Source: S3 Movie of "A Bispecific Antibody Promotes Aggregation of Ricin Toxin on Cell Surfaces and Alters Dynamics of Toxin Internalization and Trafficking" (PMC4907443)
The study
Ricin is a plant toxin with an enzymatic subunit (RTA) and a galactose-binding subunit (RTB). JJX12 is two camelid single-domain antibodies, one against each subunit, joined by a short peptide linker. The authors test whether it changes how ricin binds to, enters and moves through cultured human cells.

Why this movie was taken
It is the JJX12 condition in a set of live recordings that also includes ricin alone and ricin with JNA6, a homodimer antibody against RTB only. A549 human lung epithelial cells were transiently transfected with an RFP-tagged Golgi-resident enzyme (N-acetylgalactosaminyltransferase) to label the trans-Golgi network, TGN (red). Ricin-FITC (green) was pre-mixed with JJX12; JJX12 itself is not described as labelled here. By the Methods, cells were exposed for 20 min at 37°C before imaging (60x objective). Single two-colour panel, 30 frames; the caption gives a total length of 120 min, although the Methods say 60 min. No scale bar or clock is given.

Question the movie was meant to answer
Where does ricin pre-mixed with JJX12 go over time, and how does its position relate to the TGN?

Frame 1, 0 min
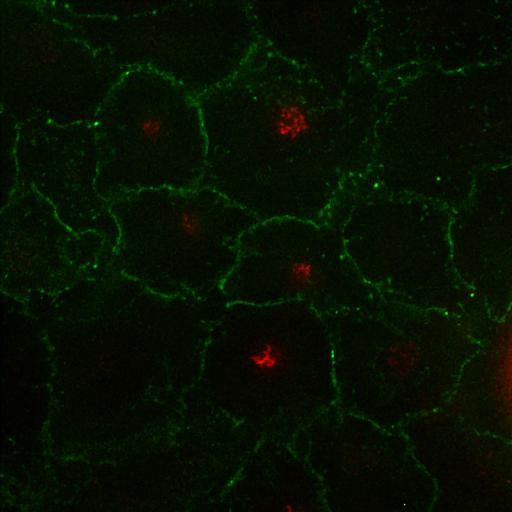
A549 cells form a confluent epithelial sheet whose surface carries the galactose-bearing glycoproteins and glycolipids that ricin's RTB subunit binds. In other work, bound ricin is endocytosed by several routes. Much of it recycles or goes to lysosomes, while a small fraction travels from endosomes to the TGN and on to the ER, where RTA escapes to the cytosol and inactivates ribosomes. JJX12 grips both subunits, so it could hinder attachment, slow uptake or, by linking toxin molecules into larger complexes, redirect them after entry. The experiment asks which of these routes the toxin still takes.

At this point, probably about 20 minutes into exposure, ricin is still mostly at the plasma membrane: ricin-FITC traces the cell-cell borders, where two neighbouring membranes seen edge-on add their signal. JJX12 has therefore not abolished surface binding. Small puncta along and just inside the borders may be early endosomes or surface clusters; one frame cannot separate them. The Golgi enzyme marks compact, ribbon-like TGNs in the minority of cells that express it well, and these show no obvious ricin. Little toxin is visible deeper in the cells, although FITC dims in acidic compartments, so some internal ricin could be missed.

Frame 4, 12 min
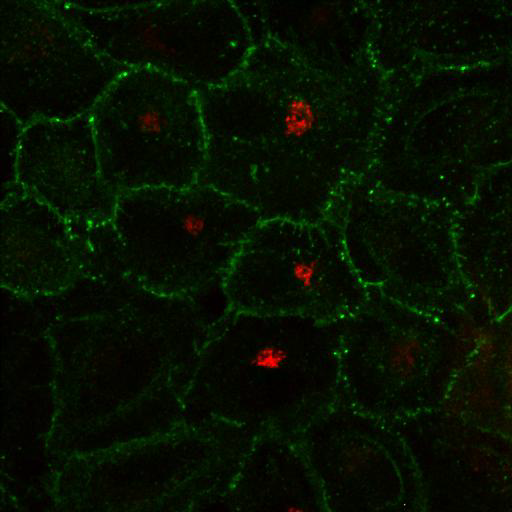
Ricin with JJX12 remains mainly on the plasma membrane, though some of it now appears to be gathering into clusters and entering the cells. Ricin-FITC still outlines nearly every cell, but several borders have become beaded, with short spikes that are probably membrane folds or filopodia where neighbours interdigitate. Small puncta are now easier to see inside some cells, and one cell with a well-labelled TGN holds a larger, irregular ricin-positive body that persists over several minutes. These are probably early endosomes, but patches on the upper or lower surface would look similar. Clustering would fit JJX12 crosslinking toxin molecules, though ordinary endocytosis also concentrates ricin.

Much of the change came within the first 4 minutes, when the TGNs also sharpened, so a focus shift likely contributes. After that, change is slow. The TGNs remain compact and show no clear ricin accumulation, so retrograde delivery is not evident yet.

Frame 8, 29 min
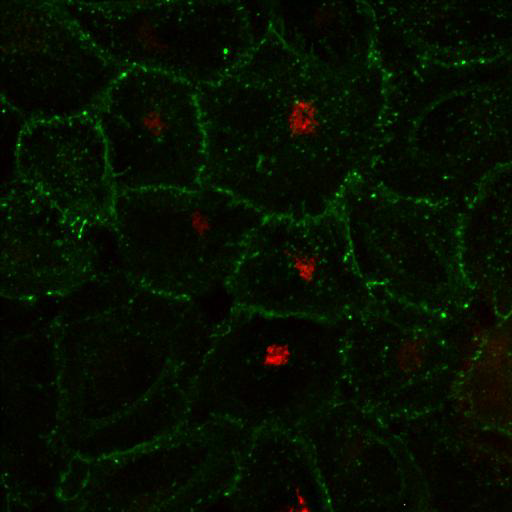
Ricin with JJX12 seems to be shifting slowly from the plasma membrane into the cells. Over these 17 minutes many borders become fainter and more broken, while fine ricin puncta become more numerous inside several cells, especially the two central cells with well-labelled TGNs. This gradual change fits endocytosis, though bleaching could contribute to the border loss, and some puncta may still lie on the upper or lower surface.

A few puncta now sit beside or at the edge of some TGNs. They could be endosomes gathering near the cell centre, where microtubules usually carry them, or the first toxin to arrive. The TGNs do not fill with ricin, so substantial delivery is still not shown, and the cell with the brightest TGN contains few puncta.

The irregular ricin-positive body stays bright and nearly in place, but its outline changes from a bent bar to a V shape. A flexible membrane fold would do this, as would a slowly moving endosome cluster. The sheet is still active: border spikes rearrange, and a small gap between neighbours widens slightly.

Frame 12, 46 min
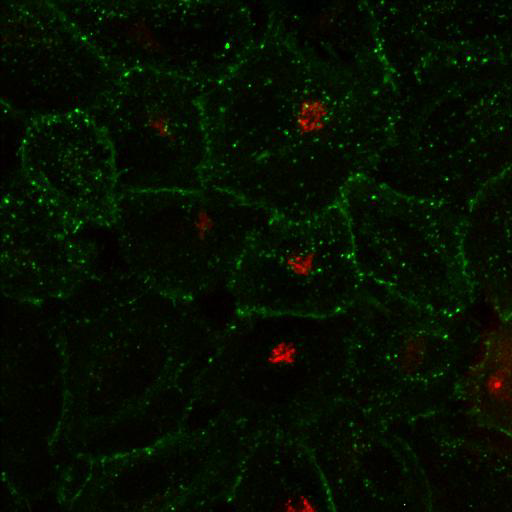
Ricin with JJX12 is now clearly accumulating in endosome-like compartments. Over these 17 minutes puncta inside many cells become more numerous and brighter while most borders fade. Bleaching would dim both, so it cannot explain this alone; net uptake is the better reading. The brighter puncta probably reflect continued delivery and endosome fusion, perhaps with JJX12-linked toxin staying clustered. In a diffusely labelled cell, a bright rounded body containing the Golgi enzyme appears abruptly at 41 minutes. The other TGNs show no matching jump, so this is probably a local event, such as an aggregate or compartment entering the focal plane, and not a refocus of the whole sheet.

In the two central cells, puncta now gather around the TGNs, fitting transport of endosomes toward the cell centre. A few overlap the Golgi enzyme in the upper central cell and its left neighbour, which could be early delivery or endosomes lying against the TGN. Most puncta remain separate, and the cell with the brightest TGN still holds almost none, so uptake varies between cells.

The irregular ricin-positive body loses more than half its brightness between 37 and 41 minutes and is now a faint streak, as if the fold flattened or left the focal plane.

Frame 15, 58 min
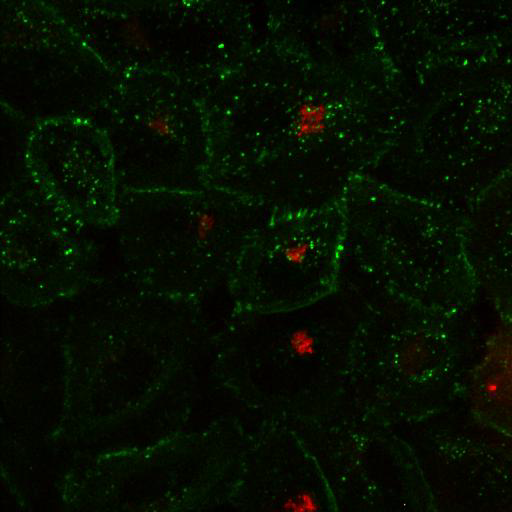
Ricin with JJX12 is now gathering deeper in the cells, as expected if endosomes are carried along microtubules toward the cell centre. Puncta cluster more tightly beside the TGNs of the two central cells. In the cell to their lower right they form a clearer ring that encloses a faint patch of Golgi enzyme, probably an out-of-focus TGN, with the nucleus perhaps beside it. Many borders keep fading, so internalisation probably continues, with some bleaching or focus drift.

Ricin sits mostly next to the Golgi enzyme. A few puncta overlap it, and ricin signal over the lower central TGN rises by about half, but no TGN fills. This looks more like late endosomes or lysosomes gathering in the same region than bulk delivery, although no endosomal marker confirms it. The cell with the brightest TGN remains almost free of puncta.

Two neighbours are also pulling inward. The lower right corner of the lower central cell retracts, mostly by 54 minutes, opening a space from its right neighbour; bright clusters collect on that side, its TGN becomes more compact, and the parallel spikes on its upper border sharpen, probably as retraction fibres or interdigitations. The cell with the brightest TGN starts to withdraw from its left neighbour, and its TGN shifts the same way by about its own width. Contracting cells could carry their Golgi along without any toxin reaching it.

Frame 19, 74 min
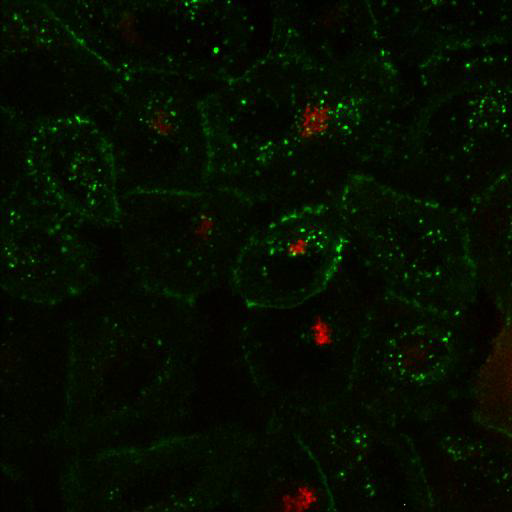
Ricin with JJX12 is being sorted into fewer, brighter compartments near the cell centre. Faint puncta across the field thin out while the bright ones hold their number, peaking near 66 minutes. In the upper central cell a tight cluster builds on one side of the TGN and a looser one on the other. Puncta now also surround the faint TGN of its left neighbour, and the perinuclear ring in the right-hand cell stands out more sharply. Fusion and inward transport of maturing endosomes would produce this, although a focus shift could hide some peripheral puncta.

The clusters mainly flank the TGNs without filling them. Ricin signal over the lower central TGN rises until 66 minutes and then roughly holds, so bulk delivery remains unsupported although contact persists. The cell with the brightest TGN has only a few faint puncta.

The sheet is coming apart locally. The lower central cell rounds from a polygon to an oval by about 66 minutes as its border spikes merge into a beaded arc. The cell with the brightest TGN detaches along the side facing its left neighbour, leaving a broad dark gap, and its TGN keeps moving away from that gap. Cortical contraction is likely in both; the compact TGN of the rounding cell argues against mitosis, and a few cells cannot establish toxicity.

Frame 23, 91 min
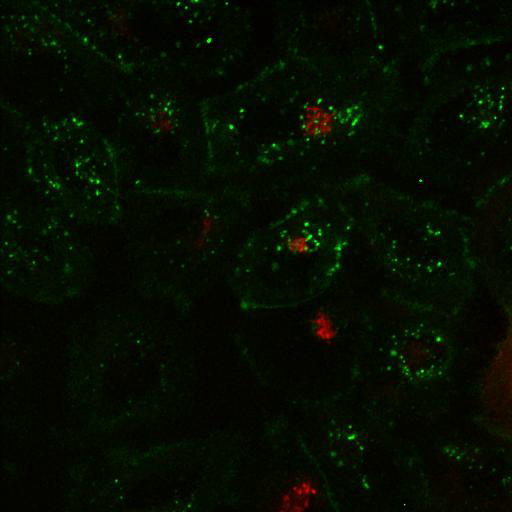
Ricin with JJX12 is continuing to move from the surface into compartments near the cell centre, now more by consolidation than by new spread. Borders fade further while many internal puncta stay bright, so bleaching alone is an unlikely cause. In the upper central cell the cluster beside the TGN becomes denser and partly streaked, probably from closely packed or fusing endosomes. Puncta also thicken around its left neighbour's TGN, and in the cell right of the lower central cell, scattered puncta resolve into an arc around a dark, probably nuclear, area.

More puncta now coincide with the upper central TGN, five to seven at a time, packed more densely over it than in the cytoplasm around it. In the lower central cell, the overlap already present earlier continues without building. A retrograde fraction is possible, but endosomes above or below the TGN would look the same. The cell with the brightest TGN still holds almost no ricin, so the overlap is not simply the Golgi label leaking into the ricin signal.

The lower central cell stays oval and anchored at one corner, so its contraction has stalled, which makes progressive rounding towards death less likely. The gap beside the cell with the brightest TGN also stays open.

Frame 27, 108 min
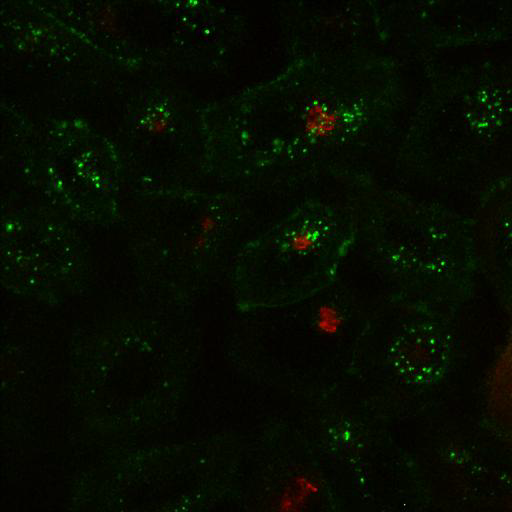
Ricin with JJX12 is now held mostly in compartments near the cell centre, and its distribution is approaching a plateau. In the lower central cell, peripheral puncta and border beads thin out by about 99 minutes, while a compact cluster persists, tightening and brightening against one side of the TGN as the signal over the TGN itself does not grow. Inward transport of endosomes would explain this, though bleaching and small focus changes probably add to the border loss. The ring in the right-hand cell remains, now as well-separated puncta.

In the upper central cell, the streaked cluster resolves into discrete puncta by 108 minutes, so it was more likely packed or moving endosomes than a fused compartment. About six puncta lie over this TGN throughout and the ricin signal there rises slightly, but they stay point-like and do not fill the Golgi enzyme's pattern. This still fits late endosomes or lysosomes against the TGN, without excluding a small retrograde fraction. The brightest TGN changes from an elongated to a blockier shape without shrinking and remains nearly free of ricin, so its change of shape cannot be tied to toxin arrival.

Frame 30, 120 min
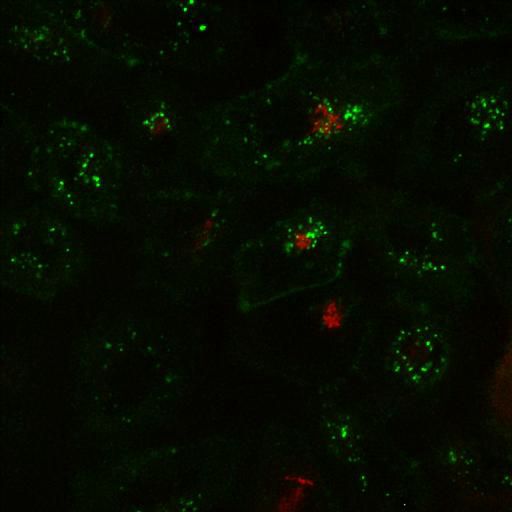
Ricin with JJX12 has reached a near-steady distribution across the field, held in compartments near the cell centre while individual puncta keep moving. In the upper central cell, puncta far from the TGN dim and the cluster beside it packs tightly again, so the loosening at 108 minutes was probably ordinary endosome movement or focus. About eight puncta coincide with this TGN by 120 minutes, and ricin signal over it now exceeds that just outside. Its left neighbour changes more: ricin signal over its small TGN rises by more than half from 108 minutes as nearly all the local puncta draw together on it. These are the best hints yet of toxin contact. The puncta remain discrete, though, so late endosomes or lysosomes above or below the TGN are still as likely as retrograde delivery. The brightest TGN stays nearly free of ricin, and in the lower central cell ricin still lies mainly beside the TGN.

The lower central cell changes from an oval to a more angular outline as its lower border straightens, suggesting renewed cortical tension and further weakening the idea of rounding towards death.

Overall, JJX12 still permits binding and uptake, with most visible ricin ending near the TGN or as points over it, not filling it. One field cannot show that JJX12 causes this.

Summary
Ricin's RTB subunit binds galactose-bearing surface molecules, and endocytosis and endosomal sorting then decide whether toxin recycles, goes to lysosomes or reaches the TGN. With JJX12 present, A549 cells still bind and apparently internalise ricin. At 0 min, probably after 20 min of exposure, ricin-FITC lies mainly on cell borders. Between 12 and 46 min the borders become beaded and fade while internal puncta multiply and brighten, which fits net uptake, with some contribution from bleaching or focus. Fine puncta are most numerous at about 46-54 min and bright ones at 66 min. From 58 to 91 min the puncta gather near cell centres, probably as maturing endosomes move along microtubules. By 108-120 min most visible ricin sits in tight clusters or rings beside or around the TGN, and the number of bright puncta is nearly steady.

The sheet also changes. From 46 to 74 min the two lower central cells contract and gaps open beside them; those gaps then stay open. All times assume the caption's 120 min; if the Methods' 60 min is right, they halve.

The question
Ricin pre-mixed with JJX12 goes from the plasma membrane (0 min) to scattered puncta (29-58 min), then to compartments near the cell centre (91-120 min). Many clusters flank the TGN, but contact does build. Ricin signal over the upper central TGN roughly doubles from 4 to 120 min, its left neighbour's TGN gathers puncta at 116-120 min, and the lower central TGN gains signal until 66 min and then holds. No TGN fills, and the brightest takes up almost nothing.

In the ricin-alone movie ricin is already in many puncta at the start, and in one cell it condenses into a mass over the TGN, brighter there than anywhere near a TGN here; other cells show less. Central clustering is thus not special to JJX12, whereas less TGN filling may be. With JNA6 little ricin reaches the TGN. In the companion JJX12 movie with a late-endosome marker, many puncta come to coincide with that marker, but ricin alone does so too. Late endosomes are therefore a supported destination for part of the ricin. Antibodies against RTA likewise hold ricin in Rab7 and LAMP-1 compartments and reduce arrival at the TGN (PMC4779987).

Each condition is one field, starting states differ, one optical view cannot separate contact from endosomes above or below, FITC dims in acid, and the authors warn that the bright TGN label hides overlap in the raw movies. A retrograde fraction remains possible.

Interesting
1. The cell with the brightest TGN stays nearly free of puncta, although ricin lines its borders at 0 min. It may take up less toxin, recycle more, or hold it out of focus. The observation is firm but the cause is not: the upper central cell also expresses the enzyme well and fills with puncta, which argues against a simple expression effect. Z-stacks, total ricin per cell and lectin staining across expression levels would test this.

2. That same cell's TGN moves toward its upper right neighbour farther than any other tracked TGN, but not steadily. About two thirds of its travel after 29 min falls between 46 and 74 min, when the cell pulls away from its left neighbour. Retraction carrying the Golgi along is the simplest explanation; centrosome repositioning is another, and toxin arriving at this TGN is unlikely. Centrosome and membrane labels and toxin-free controls would help.

3. Compact ricin clusters also form in cells without visible Golgi enzyme, such as the far upper right cell from about 60 min. Transfection is thus probably not required, and the clusters may be late endosomes or lysosomes. LAMP1 or Rab7 markers together with the TGN label, a pH-insensitive dye and nocodazole would test identity and transport.

